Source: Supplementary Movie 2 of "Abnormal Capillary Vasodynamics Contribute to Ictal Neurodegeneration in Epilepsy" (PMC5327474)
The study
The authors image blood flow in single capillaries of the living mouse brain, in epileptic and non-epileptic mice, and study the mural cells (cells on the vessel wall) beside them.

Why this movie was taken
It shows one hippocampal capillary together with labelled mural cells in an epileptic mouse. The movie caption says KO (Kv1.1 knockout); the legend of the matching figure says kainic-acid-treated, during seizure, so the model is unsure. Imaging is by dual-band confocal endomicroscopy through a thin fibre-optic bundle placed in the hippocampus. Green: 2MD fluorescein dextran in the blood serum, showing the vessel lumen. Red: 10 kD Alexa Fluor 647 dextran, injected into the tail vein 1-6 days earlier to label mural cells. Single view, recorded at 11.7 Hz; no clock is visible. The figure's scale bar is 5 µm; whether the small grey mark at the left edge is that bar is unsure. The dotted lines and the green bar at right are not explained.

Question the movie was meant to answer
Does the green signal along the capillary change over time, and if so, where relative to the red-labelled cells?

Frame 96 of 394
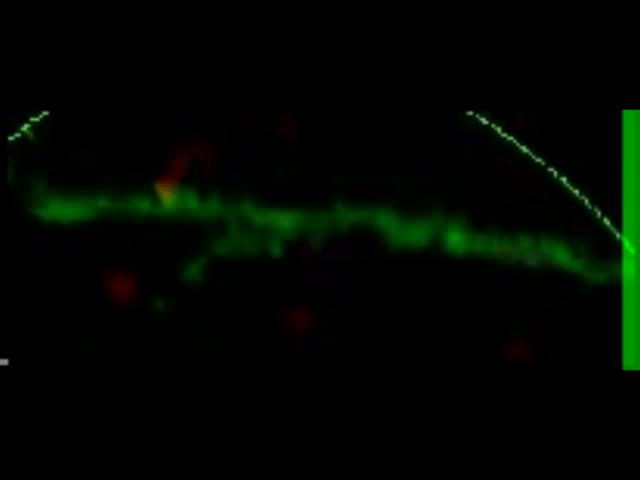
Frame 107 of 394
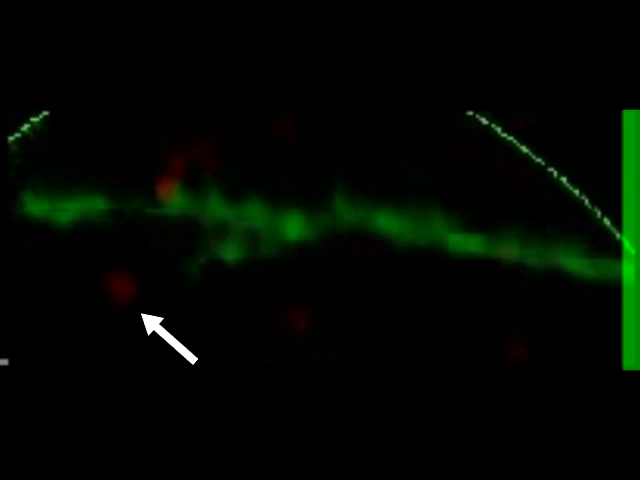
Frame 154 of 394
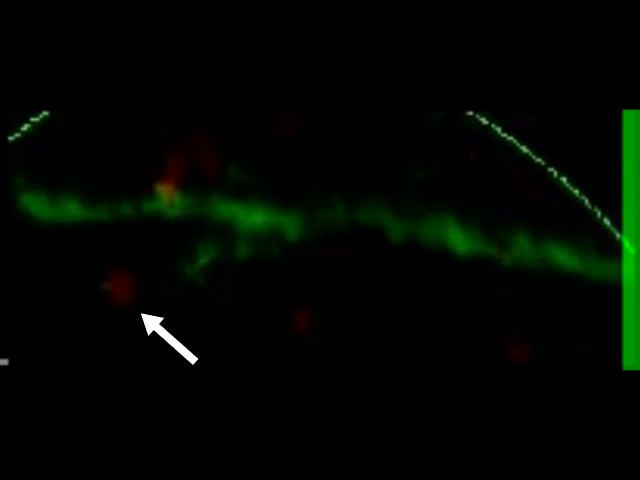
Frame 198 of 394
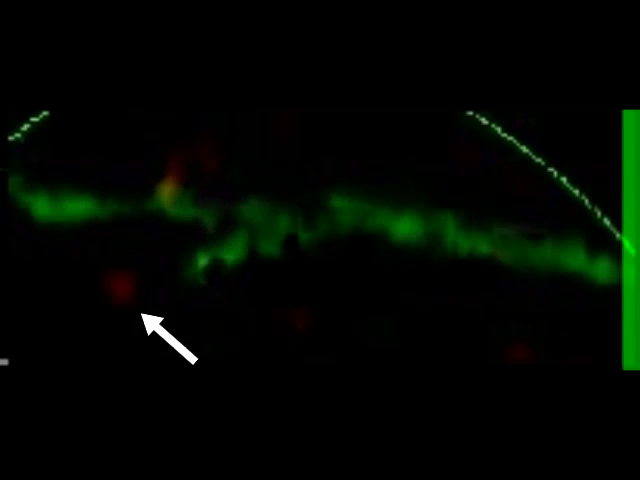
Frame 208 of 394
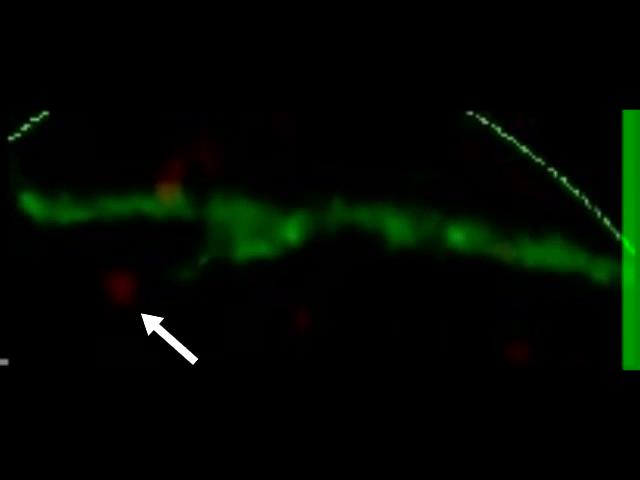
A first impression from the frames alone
The second recording may capture both the end of one flow period and the next reopening, which would bound the block's duration. Seen: in frame 96 a separate plasma spot lies past the hook on the route later shown to run beside the arrowed cell. It is gone by frame 107, and that stretch stays dark in the sampled frames until the refill around frames 304 to 309. Inference: because the branch later flows toward the junction, the spot may be the last packet to pass before supply stopped at or upstream of the cell, and losing plasma from the far end first is the expected order. With the notes' slowed-playback correction this gives an interruption of roughly 7 s. This is a fast on-off event, not a chronic no-reflow vessel.

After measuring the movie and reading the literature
A fleeting speck does not time capillary closure
In one brain capillary branch, a green speck seen just after a cut in the film is too brief, too isolated and later repeated, so it cannot be taken as the last plasma before the branch closed; the film shows the branch reopening but not when or how it closed.

The test that would decide this, following the branch before frame 96, cannot be run, because frame 96 is the first frame after a cut. What can be measured speaks mostly against the first reader.

The movie shows one capillary with a side branch passing a labelled mural cell. Late in the film plasma enters the branch from the frame edge, passes the cell and reaches the junction. The reader proposed that a green spot at frame 96 was the last plasma before closure, so that spot and refill would bracket a block of about 7 s.

The spot exists, about 4 px from the path later taken by the plasma. It is visible only in frames 96 and 97, about one acquired image. The film is continuous from the cut to frame 349, and its last 24 moving frames are a repeat.

A last packet should have supply behind it or move on. The path upstream is black in those frames and stays so until frame 299. The spot fades in place, a weak test because the stretch ahead is dim even in flow. Nor is it the last: the same place lights more weakly twice more, at 133-134 and 260-262, while the branch stays dark.

Is it plasma at all? Over tissue without a visible vessel, 2 of 34 windows of the same size ever get as bright, and 6 of 34 flash three or more times. So the spot is unusual but not beyond flicker. The hook was bright at all 3 flashes (p 0.015, chosen after the fact), which favours plasma nudged past the hook from the junction. The inner stump was not (p 0.79). I give back-filling 50%, flicker 38% and the last packet about 9%.

The timing arithmetic roughly holds: Movie 1's burned-in clock gives about 29.3 file frames per second, so 96 to 299 is about 6.9 s if nothing was dropped. But this is a minimum dark period. The earlier clip is dark too, and the interval between clips is unknown. What caused the block was not tested.

Reversible block is the paper's own claim. Figure 4A-H shows this branch opening, and Supplementary Figures 2 and 8 show closing and reopening elsewhere. Mean duration in kainate mice is 560 s. Stalls under 8 s are common in mouse cortex (PMC10495839). Two other movies did not offer a fair repeat. Uncut footage around frame 96 would settle it.

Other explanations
1. Last packet of a flow period (the reader's reading): about 9%. For: on the later flow path, in the first frame after the cut, so earlier flow may have been cut away; brighter than the two later flashes and than nearly all background. Against: 0 plasma upstream, no movement seen (weak test), 2 later flashes at the same place.
2. Leftover of the previous clip or blended splice: about 2%. Against: position dark in frame 95; frame 97 still shows the spot.
3. Red bleed-through from a labelled cell: about 1%. Against: mean colour 8/22/6 in frame 96, outside the cell. The speck at 53-54 lies on the cell and may be bleed-through.
4. Dark interval produced by a focus shift (a rival for the gap, not the spot): unlikely. The arrowed cell stays at 33-37 grey levels and the hook stays visible, but the 'mid' red spot drops from 19 to 9, so some focal or sensitivity change is present.

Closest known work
Nearest: PMC5327474 (source, main text opened): same branch and reopening, and closures filmed in other vessels, with mean durations of hundreds of seconds. It does not use this speck.
PMC10495839 (opened at passages): most individual capillary stalls in mouse cortex lasted under 8 s. Same: brief reversible stops of this order. Differs: cortex, no seizures, stalls not attributed to a mural cell.
PMC12340613 (opened at passages): brief stalls, mostly a single time point, lower local oxygen in mouse cortex. Differs: no mural-cell label, no seizures.
PMC8962364 (not opened; search summary only): pericyte loss raises stalling.
Left as new: nothing established.

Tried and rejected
- Far-end box average: contaminated by the overlaid arrow in frames 107-256; replaced by a path kymograph. The arrow's edge still raises s 55-75 to 6-9 there.
- First noise count: mask too close to the vessel, 1,029 edge hits, discarded; redone with a wide margin, then with red spots excluded and non-overlapping windows.
- The claim that every bright window holds 3 or more events came from overlapping windows around a few loci; the 34-window count replaces it.
- Time scale: the container frame rate is not available. Movie 1's clock runs 1:08.4 to 1:32.7 over 712 file frames, about 29.3 per real second, matching 2.5 file frames per frame at 11.7 Hz. The main movie's 2.5-frame period then gives 7.1 s for 96-304 and 6.9 s for 96-299, if no frames were dropped, which cannot be checked. A sampling period fitted to subsampled Movie 1 came out near 10 file frames and disagrees with this; I did not use it.

